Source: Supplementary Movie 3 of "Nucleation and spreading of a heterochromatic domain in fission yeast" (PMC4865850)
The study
The authors put the H3K9 methyltransferase gene clr4+ back into Schizosaccharomyces pombe cells whose mating-type region lacks H3K9 methylation, and follow reporter gene expression in single cells over the following generations.

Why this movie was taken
Spores carrying clr4+, from a cross with a clr4Δ parent, were germinated in minimal medium and filmed by epifluorescence (100× objective) in a temperature-controlled growth chamber as they divided into a microcolony. The cells carry two nuclear-targeted reporters, both with the ura4 promoter and terminator: YFP at (EcoRV) in the mating-type region, and mCherry at the euchromatic ura4 locus, inserted as a reference. This file is the red (mCherry) channel alone, shown in grey; Movie 2 is the green channel and Movie 1 the overlay of the same example. Single panel. No clock or scale bar is printed, and the frame interval is not stated; many frames are duplicates (about 49 distinct of 145).

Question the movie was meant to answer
What is the nuclear mCherry signal in individual cells and their descendants after clr4+ is re-introduced, for comparison with the YFP channel?

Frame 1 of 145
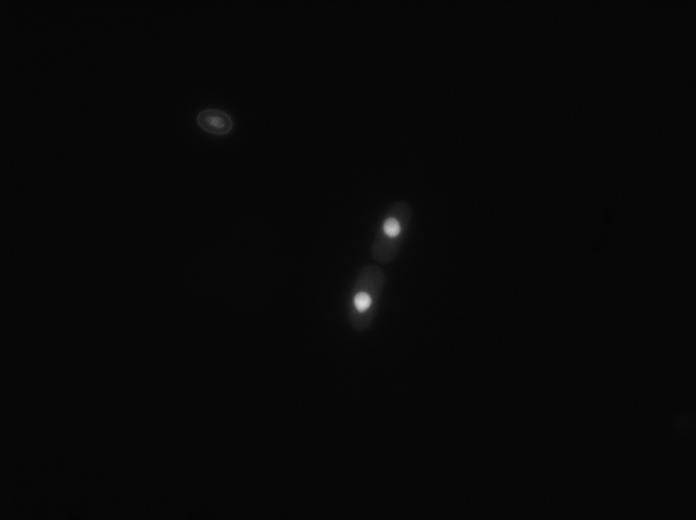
These fission yeast cells are transcribing mCherry from the euchromatic ura4 locus and importing the protein into their nuclei, so each nucleus reports accumulated reporter expression. The same ura4 promoter drives YFP in the mating-type region, where restored Clr4 can methylate H3K9, allowing HP1-family proteins such as Swi6 to bind and transcription to be repressed. Because mCherry lies outside that domain, it is the reference: if it persists while YFP falls, silencing is local; if both fall, a general change in ura4 promoter activity or cell physiology is more likely. Stable fluorescent protein is also diluted by growth and shared at division, so signal lags behind transcription.

At the start, two rod-shaped cells lie end to end, each with one strongly labelled nucleus of similar brightness and only faint cytoplasmic signal, as expected for efficient nuclear import. They are probably sisters from a recent division of a germinated spore: a dark gap separates their cytoplasms, and each has a single nucleus close to mid-cell. The small oval body nearby, with a thin rim and a centre about twice as bright as the rim, is probably an ungerminated spore. Its outline also shows in the companion YFP film, so wall autofluorescence is likely. The reference gene is therefore expressed in both cells; this channel cannot show whether YFP is silenced.

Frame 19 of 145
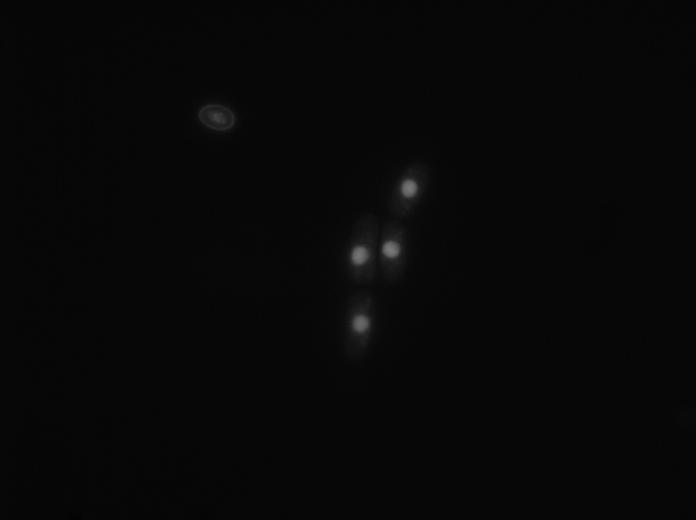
Both cells have completed a division cycle, and each of their four descendants has inherited an mCherry-positive nucleus. The cells first lengthened with their nuclei near mid-cell, where fission yeast normally places its division site. Nuclei then split almost synchronously and separated along each cell's axis, probably by anaphase spindle elongation. mCherry stayed concentrated in the daughter nuclei, as expected from closed mitosis followed by continued import. Cytokinesis followed, and the two inner daughters now lie side by side, probably because growing end-to-end cells pushed past each other.

Nuclear mCherry dimmed by about a third in both cells before they divided, so partitioning alone cannot explain the drop. Over that time the cells grew by about a fifth while their total mCherry fell only about 6%, so growth and nuclear enlargement outpacing synthesis probably explain much of it. Nuclear YFP fell too, by about a quarter, so the drop is not specific to the reference. The centre of the non-growing spore also dimmed by about 15%, so some photobleaching is likely. Since division, the four nuclei have kept similar, fairly steady signals and total mCherry has begun to rise, giving no sign that one lineage has selectively silenced the reference. The presumed spore has not germinated.

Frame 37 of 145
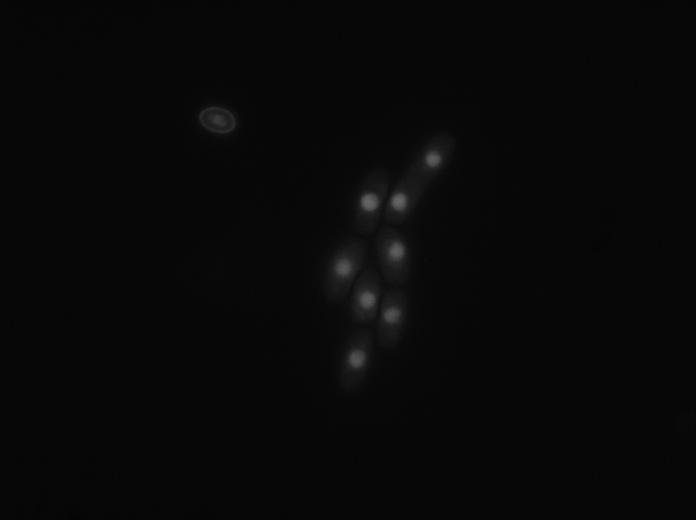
Mitosis has now raised the colony to eight mCherry-positive nuclei in seven cells, and the two halves of the pedigree are no longer in step. The lower outer cell and its neighbouring inner cell, probably sisters, divided first; the other inner cell and the upper outer cell kept elongating with single, enlarged nuclei before dividing. Sisters probably share similar size and cell-cycle state at birth, so their timing stays close while cousins drift apart.

The upper cell passed through a dumbbell stage with mCherry still confined to the nucleus and its narrow bridge, directly supporting the closed mitosis inferred earlier. Its nuclei are now well apart, but no dark gap yet divides the cell, so cytokinesis is probably incomplete.

Daughter nuclei are smaller and modestly dimmer than their parents, partly because thinner nuclei emit less light in epifluorescence. All eight remain clearly labelled, consistent with continued mCherry synthesis, though inherited protein contributes. No lineage has selectively lost the reference.

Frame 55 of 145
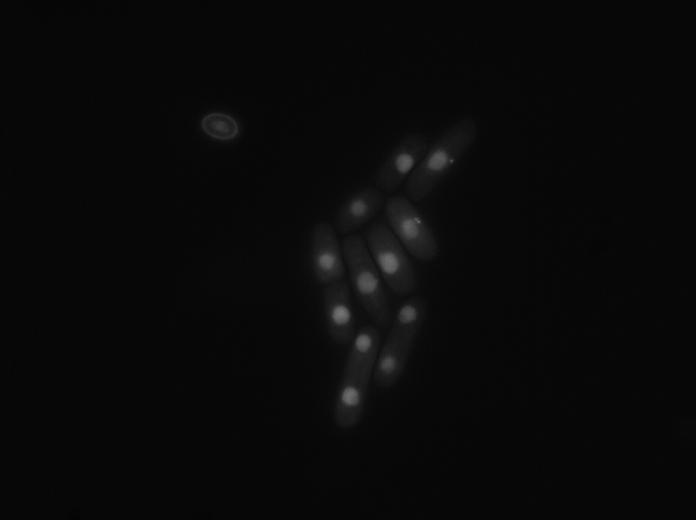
Another round of mitosis has raised the colony to 12 nuclei in about 10 cells, and the two halves of the pedigree still differ in timing, though less cleanly than before. Three of the four cells that split their nuclei descend from the two cells that divided first last time. The fourth, at the lower right, comes from the slower half, while one central cell of the faster half has not yet divided. The other three slower cells also still hold single, enlarged nuclei. The head start has therefore mostly lasted another generation, as expected if division timing depends largely on reaching a set size and relatives begin with similar sizes, but individual variation is starting to blur it.

The two cells on the upper-left side divided first and now show gaps between their daughters. The lower two followed and remain continuous between well-separated nuclei, so cytokinesis lags behind nuclear division.

All nuclei retain mCherry, and the undivided ones hold their signal as they enlarge, suggesting that synthesis and import roughly keep pace with growth. Some sister nuclei differ in brightness, but the undivided central nucleus dimmed and recovered within this interval, so focus is a likelier cause than unequal inheritance or silencing.

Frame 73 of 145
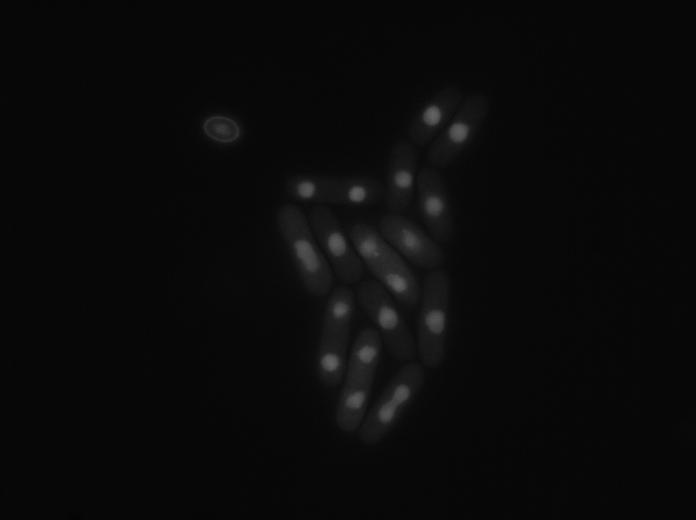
The colony is running two rounds of mitosis at once, so successive generations now overlap. Three of the four cells that were still undivided have split their nuclei, while several cells from the faster half, and one from the lower right, have already entered their next mitosis: 14 distinguishable cells now carry 18 nuclei, counting two still in mid-division as one each. The inner cell that divided most recently first drove its nuclei almost to its tips; they then moved back inward, as fission yeast nuclei do once the anaphase spindle disassembles.

Timing is only loosely inherited. The undivided inner cell has barely elongated, although its probable sister at the upper end has divided. One lower binucleate cell also keeps its earlier length without a clear gap, while its neighbour separated and regrew; slow septation or impaired growth could explain this.

All lineages retain nuclear mCherry. The nuclei of the divided central cell dimmed at mitosis but recovered, supporting continued expression or a focus effect over silencing. The undivided inner nucleus is faint and its focus uncertain, so it remains ambiguous.

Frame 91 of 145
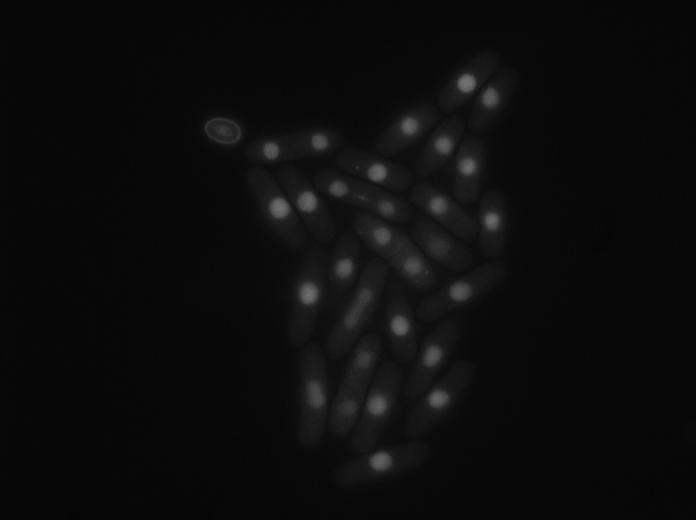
Most of the colony has completed another division while three cells have stalled, so it now has 25 cells and 29 nuclei, counting one in mid-anaphase as one. The four upper cells all split their nuclei within a short span. Both daughters of the upper-left cell have again divided their nuclei, one with a fine mCherry streak still joining the pair, and both daughters of the lower-left cell are now in or entering mitosis. Close relatives therefore still tend to divide together; stalled cells are the main exceptions.

Those cells are two binucleates that have neither separated nor regrown and the undivided inner cell, which has not lengthened. They come from both halves of the pedigree, probably reflecting stress, damage or failed cytokinesis rather than one inherited silencing event. Their nuclei are blurred and faint, with relatively bright cytoplasm, suggesting weakened import or retention, although focus contributes. Without growth, dilution cannot explain the fading.

Dividing lineages keep strong nuclear mCherry, so the reference remains expressed in healthy cells.

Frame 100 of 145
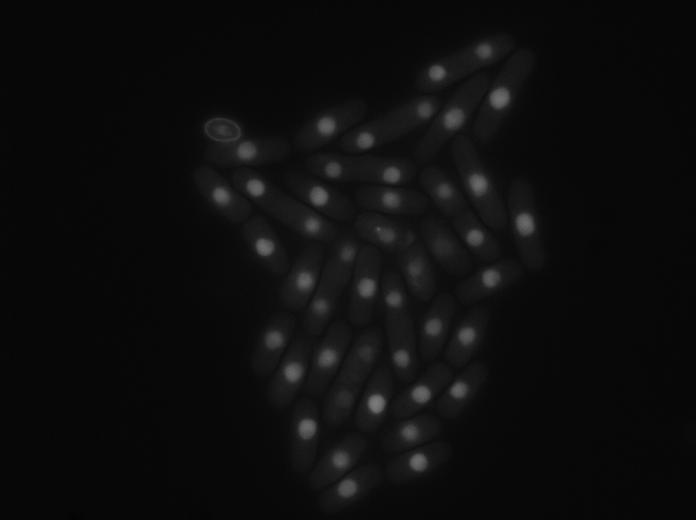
The healthy cells have run through another near-synchronous round of mitosis, taking the colony to about 45 nuclei in 37 cells. Four neighbours along the lower right led: their nuclei were single, then driven almost to the cell tips, and gaps formed before the nuclei moved back toward the middle of each daughter. One of these pairs was briefly joined by a thin mCherry streak, probably the last of the nuclear bridge. Left-side cells followed, while some upper cells are still elongating with one bright nucleus.

The central stalled binucleate now has a gap between its daughters, so its cytokinesis was delayed rather than failed, as I had suggested. Both daughters remain short and dim. The lower binucleate still shows no gap, and the undivided inner cell has not grown; their nuclei are fainter against the cytoplasm.

New daughter nuclei often look dimmer, but many of the earliest-formed have regained signal, consistent with continued import and euchromatic ura4-reporter expression. The fading is confined to the arrested or delayed cells, where YFP loss could not be read as local silencing.

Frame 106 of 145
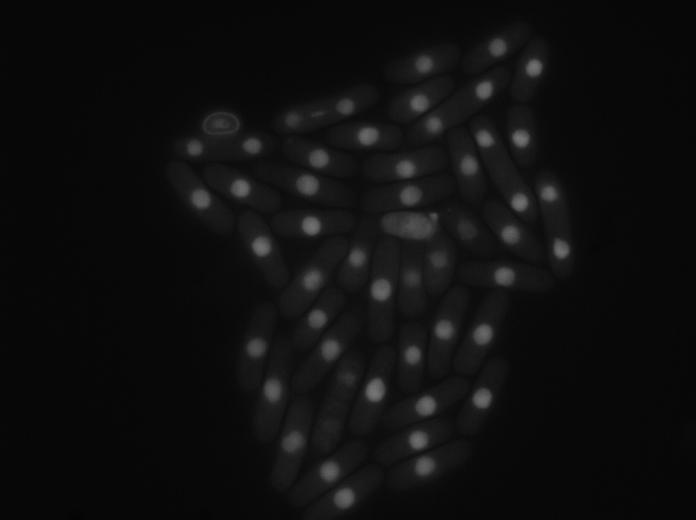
The upper half of the colony has completed the mitotic wave while one short, dim cell at its centre has probably died. It is one of the two daughters of the stalled central binucleate, so death follows a long arrest and a late separation. That cell still had a faint nucleus, a bright speck and then a bright band at one end; now signal fills its whole body and no nucleus stands out. Loss of nuclear-envelope and membrane integrity would release mCherry, but redistributing so little nuclear protein should not make the whole cell bright, so much of the signal is probably autofluorescence, not renewed ura4 transcription. The companion YFP film agrees, since this cell and its stalled relatives glow throughout their bodies there too.

Six upper and left-side cells split their nuclei, bringing the colony to about 50 nuclei besides the dead cell. One is in late anaphase or just past it, with a bright streak between its nuclei, probably the remnant of the nuclear bridge. Lower cells are elongating with single, labelled nuclei.

The lower binucleate still lacks a gap in this channel. Fading is not confined to stalled cells, as I wrote: one daughter of a recent central division is now dimmer than its sister, through focus or early decline.

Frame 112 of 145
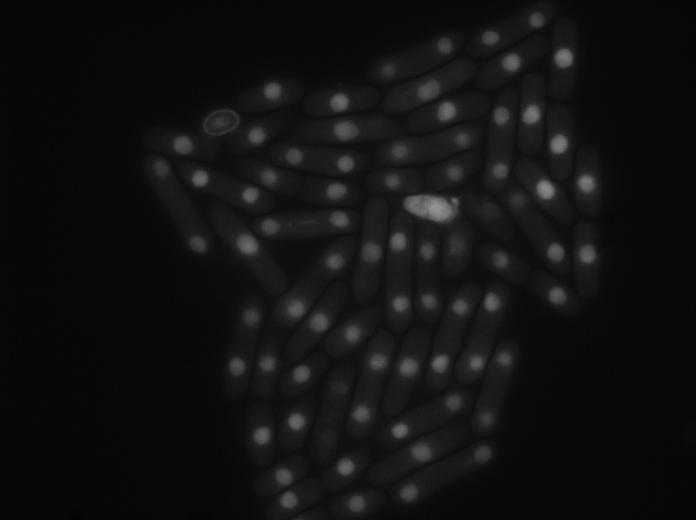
The colony has passed through a dense wave of mitosis, rising from about 50 to about 75 nuclei besides the dead cell. Lower-left cells led, and gaps now separate many of their daughters. The lower and central cells followed: nuclei lengthened or became dumbbells, then separated. One left-side cell still has a fine mCherry streak between its nuclei, while a few upper and lower cells have enlarged or elongated nuclei and are probably at or near mitosis. The dim central cell I suspected of early decline has probably just split its nucleus, so its dimness was more likely focus or a temporary low.

The dead cell has steadily brightened and become mottled. A single release of stored mCherry would not keep increasing, so this favours autofluorescence from degrading contents. Two short neighbours have not divided, and their nuclei are almost lost against the cytoplasm, perhaps from failing import or retention. The lower binucleate remains faint without a clear gap. Dividing lineages retain nuclear mCherry, so the euchromatic reference still shows no heritable silencing.

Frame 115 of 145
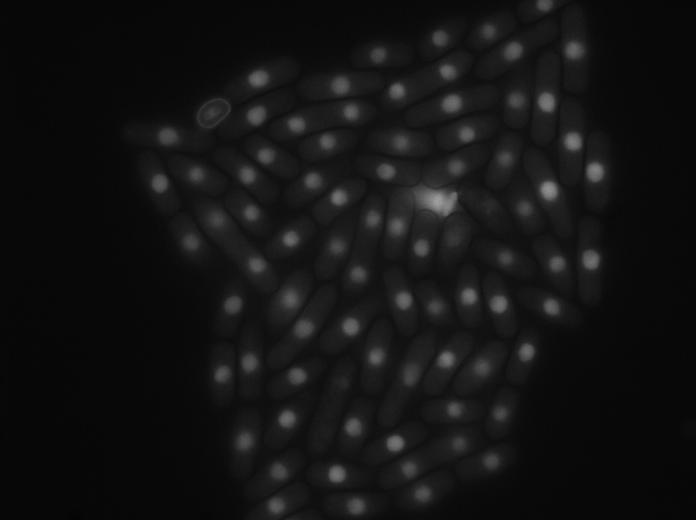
The colony has moved from nuclear division into cytokinesis and regrowth. Most pairs that were still binucleate now show gaps between daughters, and their nuclei have returned from near the tips toward mid-cell. The left-side cell that carried the mCherry streak has become two daughters set at an angle, probably because they bent apart as the septum was cleaved. Daughters like these have swung into and closed the space beside them. About five more cells split their nuclei, giving roughly 80, while right-edge cells lengthened with single, bright nuclei and are probably next.

The dead cell has lost its oval form. Its neighbours' rounded ends now indent it, probably because without turgor it cannot resist their growth. Its signal is smoother and no longer rising.

The two short neighbours and lower binucleate remain stalled, with nuclei barely above cytoplasm. New daughters elsewhere keep distinct mCherry nuclei; several blurred ones are probably out of focus. The reference therefore survives another division without clear lineage-wide loss.

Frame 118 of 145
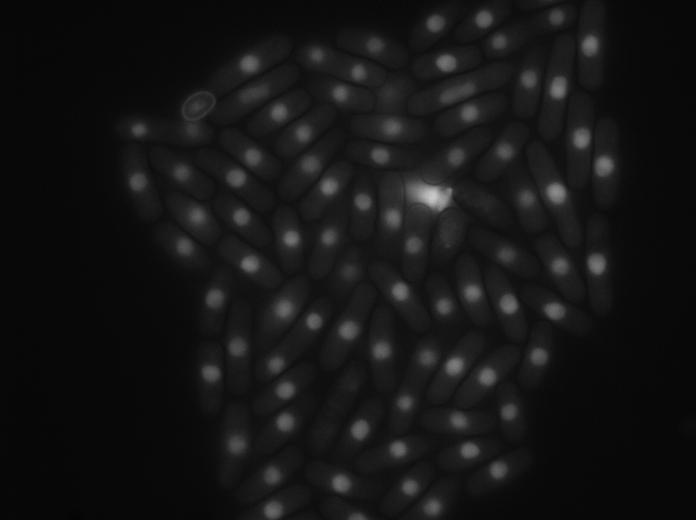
The colony is finishing its mitotic wave as the last undivided stragglers catch up. About five more cells have split their nuclei, including three at the upper and left margins and two lower interior cells, giving roughly 85. Two upper cells have nuclei drawn into bars along the cell axis with mCherry still inside, as expected while the anaphase spindle stretches the nucleus in closed mitosis. Earlier binucleates have separated and swung apart. The right-edge cells I expected next remain uninucleate and bright.

Two newly separated daughters, one upper and one central, have become dim and blurred while their sisters stay distinct. Crowding has probably pushed them out of the focal plane, so this is not evidence of reference silencing.

The dead cell has begun to brighten again, by about a quarter, while neighbours continue to squeeze it. The short cell beneath it now has granular contents, a speck and no clear nucleus, resembling the dead cell's early stages; it may be dying. The lower binucleate remains stalled.

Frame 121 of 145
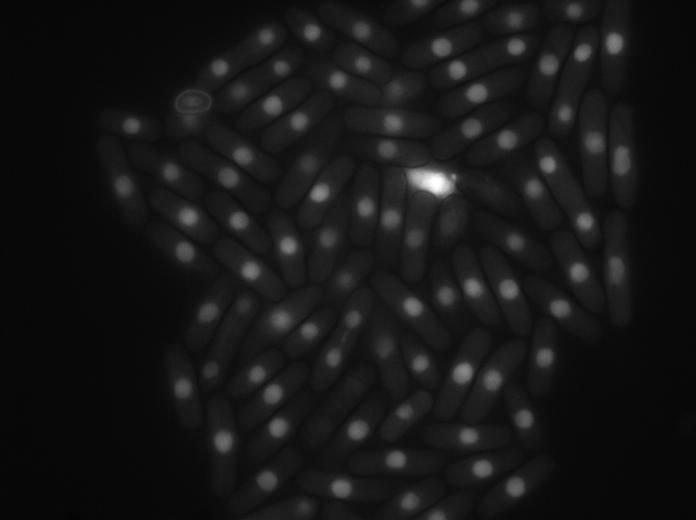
The right-edge cells have begun the mitosis I expected, as about seven cells across the colony split their nuclei. Two cells near that edge now carry separated pairs, while two at the margin have nuclei stretched along the cell axis and dimmed, probably early anaphase spreading similar mCherry through a longer, thinner nucleus. Both upper bars have resolved into pairs, supporting the anaphase reading. A central cell has also split, with a faint mCherry streak joining its nuclei, probably a bridge remnant. Earlier binucleates have separated.

The upper and central daughters that had blurred are regaining distinct nuclei, supporting focus over silencing; a few other interior nuclei have now blurred instead.

The dead cell has brightened by at least another third, saturating the image in places, while neighbours squeeze it smaller; compaction and continuing degradation could both contribute. The short cell beneath it has no clear nucleus but has not brightened, so its death is unconfirmed. The lower binucleate remains stalled.

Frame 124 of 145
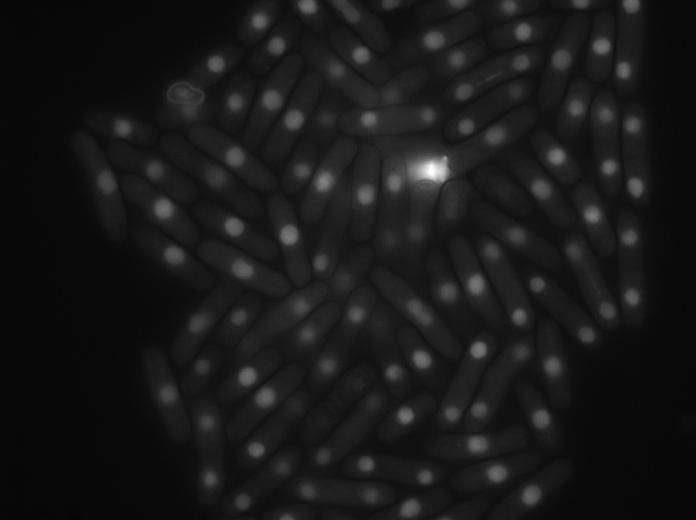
The colony has entered another broad wave of mitosis: roughly 18 cells have split their nuclei, mainly along the right and lower sides. Both stretched nuclei at the right margin are now separated pairs, confirming anaphase. An upper cell and a lower-right cell each carry a fine mCherry streak, probably a bridge remnant, while a central cell's nucleus is still elongating. With so many full-length cells dividing together, this is probably the next round, not only the stragglers I described.

Several new pairs lie near the cell tips, as spindle elongation would place them, and look smaller and dimmer than their parents. Earlier binucleates have separated. mCherry is inherited across all these divisions, with no lineage-wide loss of the reference.

The dead cell is squeezed smaller but still bright. Its short neighbours and the lower binucleate remain stalled without clear nuclei. The presumed spore's rim has buckled, perhaps under pressure from neighbouring cells, without outgrowth.

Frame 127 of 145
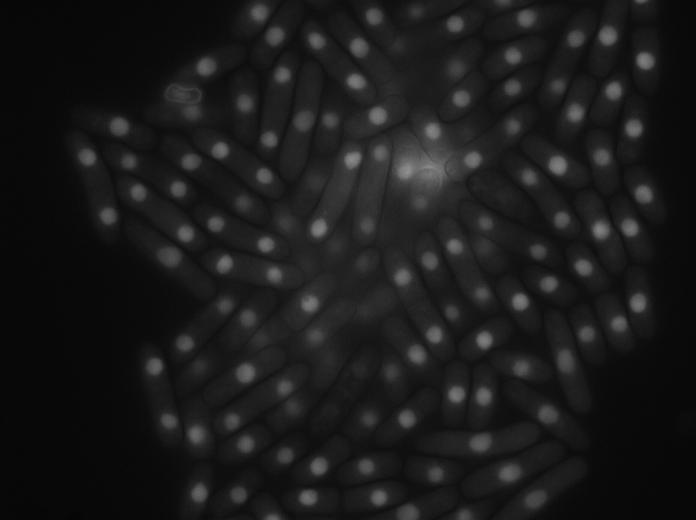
The mitotic wave has crossed to the left and central colony, where about 15 cells have split their nuclei, while the right-side cells that led have mostly undergone cytokinesis. Pairs there are now separate daughters with nuclei nearer mid-cell. The central elongating nucleus has resolved into a pair, confirming anaphase. Several lower-right cells remain long with single, enlarged nuclei and are probably next.

The dead cell's compact bright body has abruptly given way to a weaker, diffuse glow as neighbouring cell ends move in. Its centre fell by nearly half, but the light spread outward with no clear loss in total, so the neighbours have more likely pushed the body out of the focal plane than burst it. The distinct nucleus within the glow probably belongs to a live neighbour, so its brightness there should not be read as increased reporter expression.

Many interior nuclei have blurred together while margin nuclei stay sharp, so crowding is probably tilting or stacking cells; this is not selective silencing. New daughters retain mCherry, while the lower binucleate remains stalled. The presumed spore's rim is dented further, without outgrowth.

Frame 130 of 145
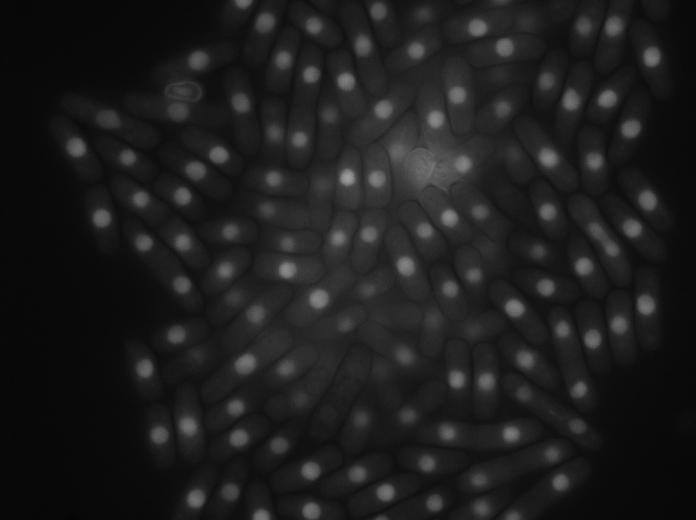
The lower-right cells have now gone through the mitosis I expected, while the left and central cells that led the last wave have moved on to cytokinesis. Five long lower-right cells that held single enlarged nuclei now carry well-separated pairs, one still joined by a faint mCherry streak. One right-side nucleus is drawn out along its cell, probably in anaphase. The full-length left-margin and upper-central cells have also split their nuclei. The two long binucleates left of the dead cell are now four short cells, each nucleus recentred; the left-margin pairs have separated too.

The dead cell's glow is weaker at its centre but still broad, as expected for a body lying above or below the focal plane. The sharp, rounded edges within it probably belong mainly to the ends of live neighbours lit by that glow, since the companion YFP film shows cell ends in the same places. The presumed spore's rim has partly rounded out again, so its buckling was not steady collapse.

The separated daughters keep clear nuclear mCherry, so the reference is still inherited. The lower binucleate remains stalled, granular and without clear nuclei.

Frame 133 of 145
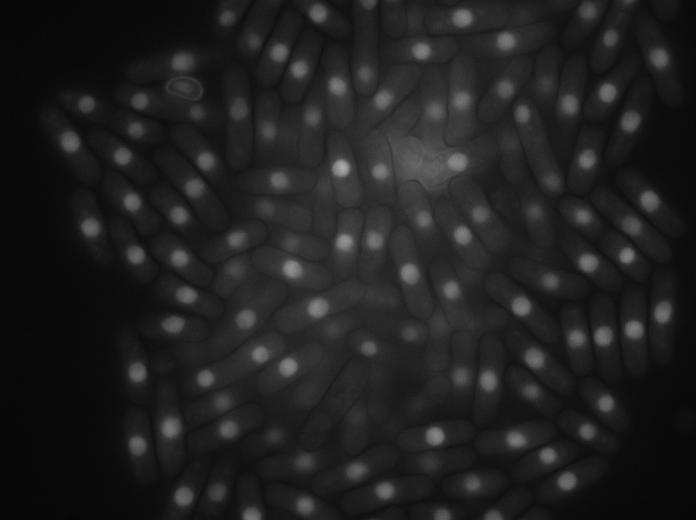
The lower-right cells have finished cytokinesis. All five long binucleates are now pairs of separate, shorter cells, with nuclei moved inward from near the tips. The streak between one pair has gone, consistent with loss of the last nuclear bridge. The right-side cell with a drawn-out nucleus has also become two daughters, confirming anaphase. Several pairs have swung out of line, probably as septum cleavage freed them to pivot.

Mitosis continues elsewhere: about five full-length cells split their nuclei, including two beside the presumed spore, one at lower left, one at the top and one right of the dead cell. The large central and upper cells still hold single nuclei.

One lower-interior nucleus has dimmed beside its bright neighbour, probably through focus; other new daughters keep clear mCherry, so reference inheritance holds. The dead cell now shows only as a weakening, blurred glow behind the live cells that meet over it, consistent with a body out of the focal plane. The lower binucleate remains stalled without clear nuclei.

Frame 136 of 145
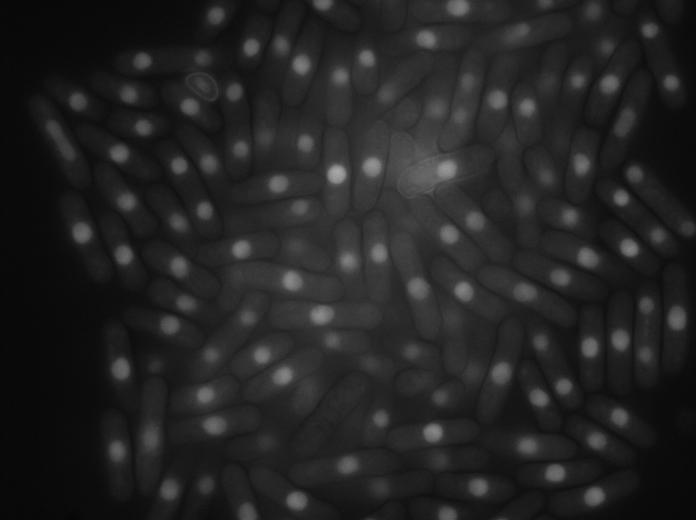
The colony is starting another spread-out round of mitosis, led by cells along its margins. About nine full-length cells have split their nuclei, mostly on the right side, with others above and beside the presumed spore and one in the lower-left interior. One of four parallel right-margin cells has divided its nucleus while the other three hold single, large ones, so even close neighbours differ slightly in timing. A faint mCherry streak still joins its pair.

At the left margin, upper edge and upper right, nuclei are drawn out along the cell axis and dimmed, as is a lower-left one. This fits early anaphase spreading the same mCherry through a longer, thinner nucleus, rather than reporter loss. Binucleates beside the spore and right of the dead cell have separated, and their daughters keep mCherry.

A live neighbour now lies across the dead cell's glow, with one bright nucleus. Its outline is lit along the edge, probably by out-of-focus light from the dead cell rather than by compressed debris. The lower binucleate remains granular, without clear nuclei.

